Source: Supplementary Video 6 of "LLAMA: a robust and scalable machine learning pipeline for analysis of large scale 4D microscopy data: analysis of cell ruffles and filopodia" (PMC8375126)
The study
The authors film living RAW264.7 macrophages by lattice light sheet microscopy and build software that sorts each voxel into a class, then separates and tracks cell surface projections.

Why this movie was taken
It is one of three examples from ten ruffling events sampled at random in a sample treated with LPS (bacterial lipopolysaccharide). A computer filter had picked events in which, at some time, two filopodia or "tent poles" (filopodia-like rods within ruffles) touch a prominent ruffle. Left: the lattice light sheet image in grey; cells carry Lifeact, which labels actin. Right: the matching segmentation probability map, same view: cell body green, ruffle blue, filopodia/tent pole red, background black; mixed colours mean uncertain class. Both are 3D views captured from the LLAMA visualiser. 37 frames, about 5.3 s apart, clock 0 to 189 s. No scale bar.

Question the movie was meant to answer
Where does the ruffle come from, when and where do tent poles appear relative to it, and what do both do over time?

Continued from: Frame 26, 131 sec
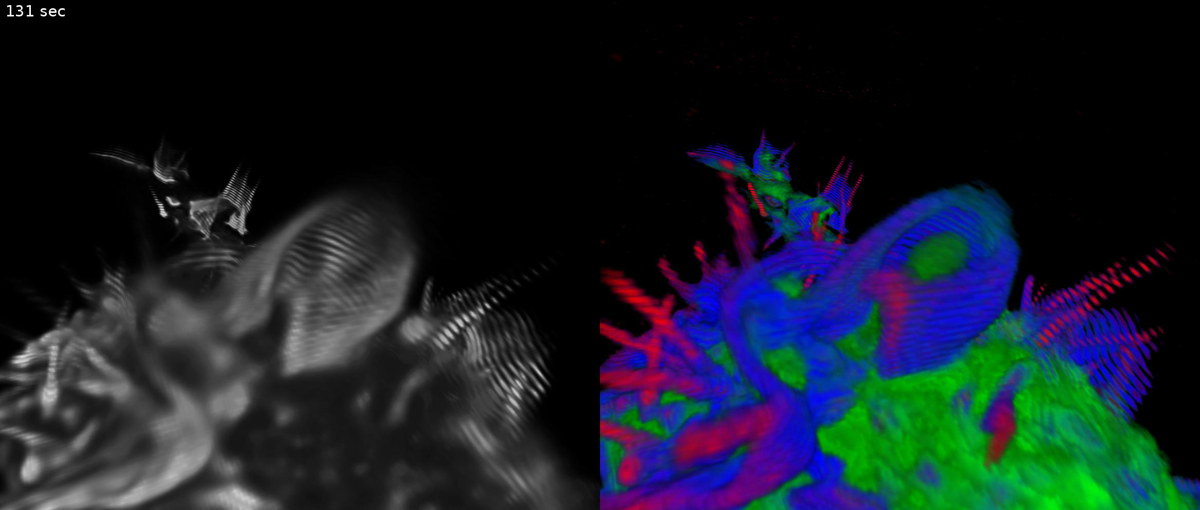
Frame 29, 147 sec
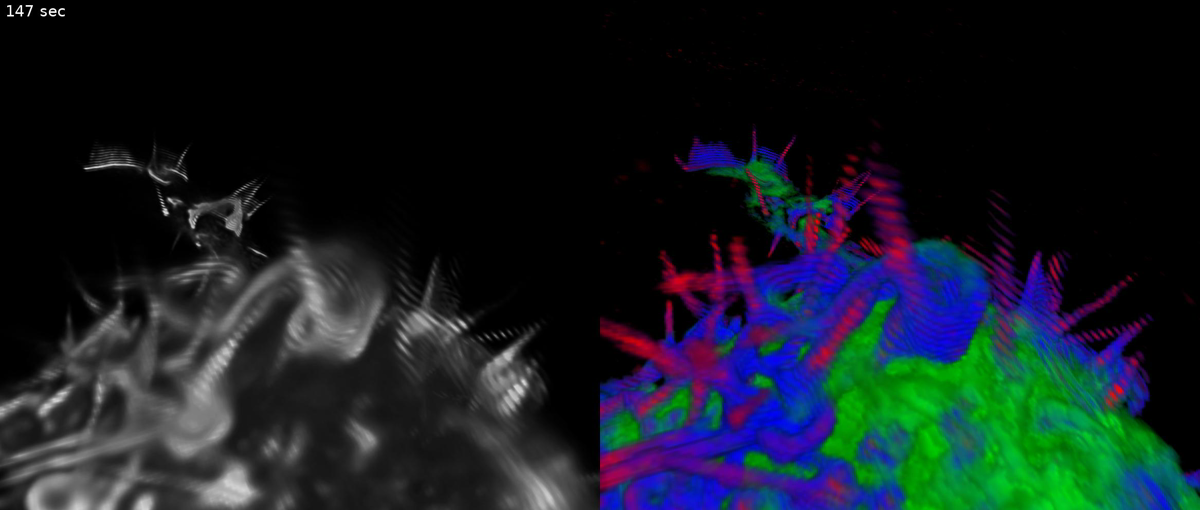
The macrophage now shrinks its crest cup while a rod pushes out above it. The cup's basin is still open at 136 s, then narrows, and by 147 s its cell-body patch has gone, leaving a compact sheet with curved, nested Lifeact bands. The walls have probably folded together or curled. This is the best candidate for closure so far, but retraction or turning would also hide the basin, and no sealed vacuole is visible.

Tent-pole class along the flap edge reaches past the cup's top by 141 s and becomes a tall protruding rod by 147 s. That favours a real bundle over a thickened margin at 131 s, as growth or tilting exposes it while the sheet contracts. A second rod takes another route: the thick bundle lying on the bare surface below the cup seems to swing up about its base by 141 s and stands as a tall, mixed-class rod beside the cup by 147 s, with no sheet of its own.

On the shoulder, the S-shaped ridge bends into an open U by 136–141 s, then crumples into a lobe; a straight tent-pole strut still links it to the crest. The flank fan likewise breaks into rods with small webs, so bundles again outlast sheet.

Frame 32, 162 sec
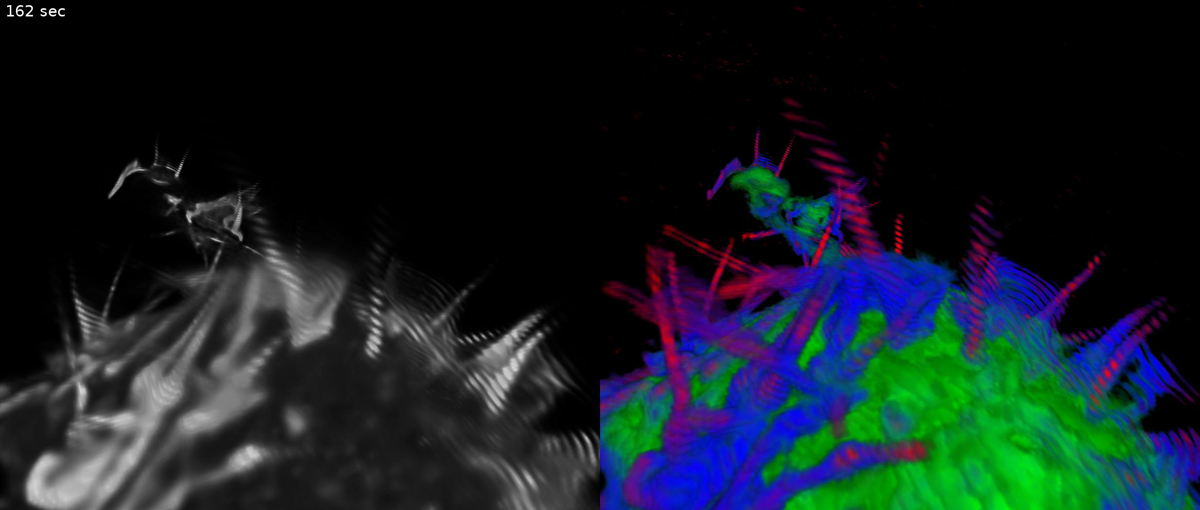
The macrophage now dismantles its crest cup, mainly by retraction, and draws the shoulder sheet into straight ridges. The cup still looks rounded at 152 s, then shrinks and flattens, leaving a narrow flap by 162 s. With no sealed vacuole visible, the closure proposed at 147 s looks less likely. The tall rod persists and leans toward the distant strand, so this bundle outlasts the cup's walls.

On the shoulder, the crumpled lobe opens from 152 s. By 157 s, nearly parallel ridges run down from the crest, with cell body exposed between them. Branched actin is probably thinning between stiffer supports, perhaps under tension, though edge-on folds would look similar. The strut fades toward ruffle class as a neighbouring ridge gains mixed tent-pole class, so support identity remains changeable.

At the outer shoulder, a sloping rod pivots upright. On the flank, the rod that swung upright beside the cup stays put and its Lifeact signal strengthens by 162 s as the cup draws away from it. Next to it a pointed web widens, and webs also broaden between the lower rods, again sheet joining existing bundles.

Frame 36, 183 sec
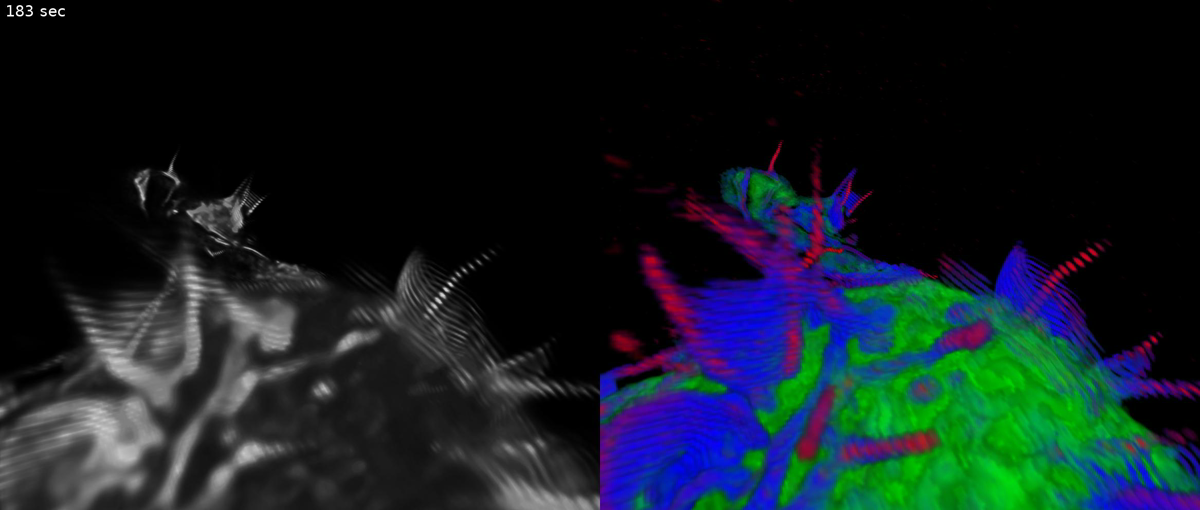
The macrophage now raises a new shoulder ruffle between two rods already in place. From 168 to 178 s, a mixed-class ridge swings upright and sharpens into a tent-pole column with a narrow sheet along it, while the outer-shoulder rod stands across a gap. By 183 s a broad ruffle bridges the two, its free edge sagging between them. This is the clearest rod-then-sheet example so far. Appearing within about 5 s, the sheet was probably partly a fold pulled open between the supports, with branched-actin growth contributing. The earlier parallel ridges therefore included at least one real bundle.

The tall crest rod leans over the distant strand and seems to join the column's top. The cup's remaining flap shrinks to a small lobe with no vacuole visible, favouring retraction.

On the flank, the lower web thins to rods by 178 s, while a pointed sheet rises beside another rod. The upright rod beside the former cup vanishes by 183 s; an actin-rich band reaches its foot, so it retracted or tipped over.

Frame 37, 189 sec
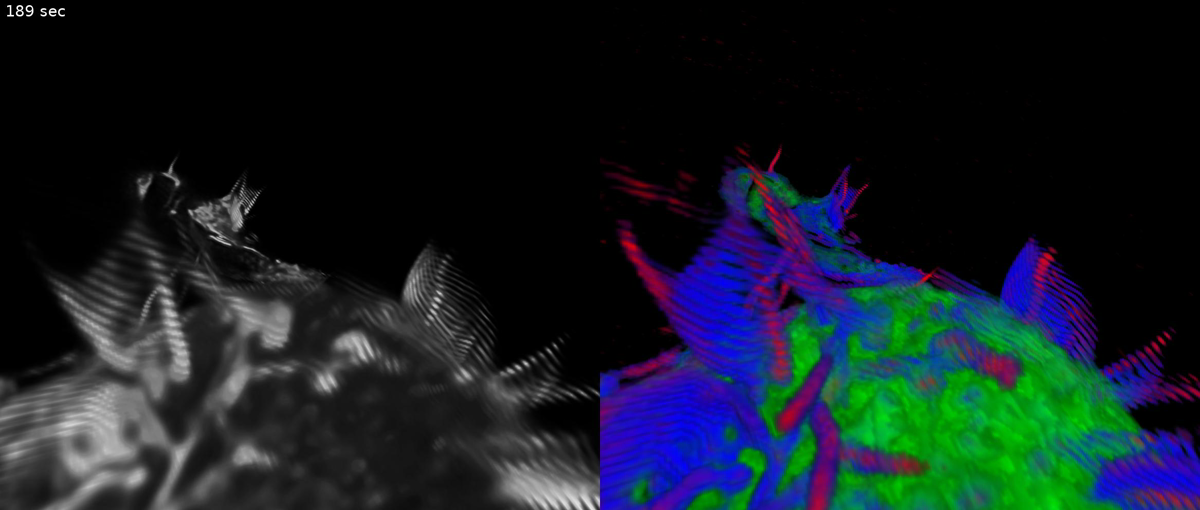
The macrophage ends the movie still building sheet on existing rods. Within about 5 s the shoulder ruffle rises to a peak beside its inner column and follows the outer rod as its tip leans away, so its free edge deepens into a notch between two supports. Branched actin is probably extending along the bundles, while their spreading pulls the fold open. The crest rod swings off the ruffle to cross the strand, making the join suggested at 183 s probably overlap.

On the flank, the isolated rod steepens as the pointed sheet widens around it into a fan. It may be becoming a tent pole by incorporation, but a rod standing just in front of the sheet would look the same. Over the cell body, a second tent-pole band appears along a ridge. The front ruffle shows small round Lifeact-poor spots, either pits or gaps; vacuoles cannot be confirmed.

Across this event, rods often precede sheet, but some emerge within or outlast it, and at least one rose from a surface ridge with no sheet beside it. Rods and sheets both pivot and remodel within seconds, and no macropinosome closure was demonstrated.

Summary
This LPS-activated macrophage repeatedly built, folded and dismantled actin-rich sheets around rod-like supports. Probably, branched actin drives the sheets while bundled filaments stiffen the rods; Lifeact marks both without distinguishing them. At 0 s the cell already carried a large flank ruffle and several shoulder rods. From 0 to 15 s, a veil formed from the foot of a shoulder rod and a low surface ridge beside it, growing into a tall ruffle with side flaps by 47 s. At the outer shoulder a second sheet filled the gap between two rods (31–42 s) and flattened by 57 s. The flank ruffle narrowed, swung outward around a rod, and by 57 s left slender rods on a small foot. The shoulder veil unfurled between 68 and 73 s, sagged by 89 s, partly refilled by 105 s and collapsed by 131 s. A crest cup deepened around 115 s, opened at its rim, and shrank away by 162–183 s, mainly by apparent retraction. From 178 to 189 s a new ruffle rose between two standing rods. Over the whole view, ruffle class grew by about two-thirds to 84 s and was back near its starting area by 178 s, while rod class roughly tripled between 105 and 131 s; sheets hiding rods behind them may account for part of this. Closure into a macropinosome was never demonstrated.

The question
The movie answers partly. The shoulder ruffle arises from the dorsal cell surface at a standing rod and an adjoining ridge (0–15 s), and two more sheets form between pairs of standing rods (31–42 and 178–189 s); these are the clearest rod-first cases. The flank ruffle's origin precedes the movie. Elsewhere rods become distinct within or after sheets (36, 89 s) or outlast them (57, 147 s), and one grows on the bare surface and swings upright with no sheet beside it (115–147 s), so there is no single order. Over time, sheets widen, fold and retract while rods pivot, become embedded, protrude or vanish. Overlap, edge-on sheets and mixed classes leave some rod identities uncertain. The movie does not show whether rods are needed for ruffling; primary macrophages make macropinosomes without visible tent poles (PMC8355319).

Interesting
First, sheets gain large areas within about 5 s (68–73, 178–183 s). The cell may unfold stored membrane rather than assemble it all anew, as neutrophils do by unwrinkling when they spread or engulf (PMC5575107). Confidence is moderate, since tilting also changes apparent area. Measuring 3D surface area with a membrane marker, with and without acute Arp2/3 inhibition, would test this.

Second, rods remain as sheets disappear (57, 147 s), suggesting that bundled actin turns over more slowly than branched actin. Confidence is moderate, because tight folds can look rod-like and the retreat of a sheet also uncovers rods behind it. Co-imaging fascin and an Arp2/3 subunit, with photobleaching of actin, would compare them.

Third, the distant strand changes from a sparse strip with a bright ring (0 s) to one bearing small webs and spikes (89, 147, 189 s). It may be an active cell process with its own actin assembly; by 178–189 s it appears to run into a thin, textured layer along the crest, so it could be this cell's far margin or a neighbour touching it. Confidence in the change is fairly high, but low for its origin. Mixed cultures with differently labelled cells and a membrane dye would reveal its owner.

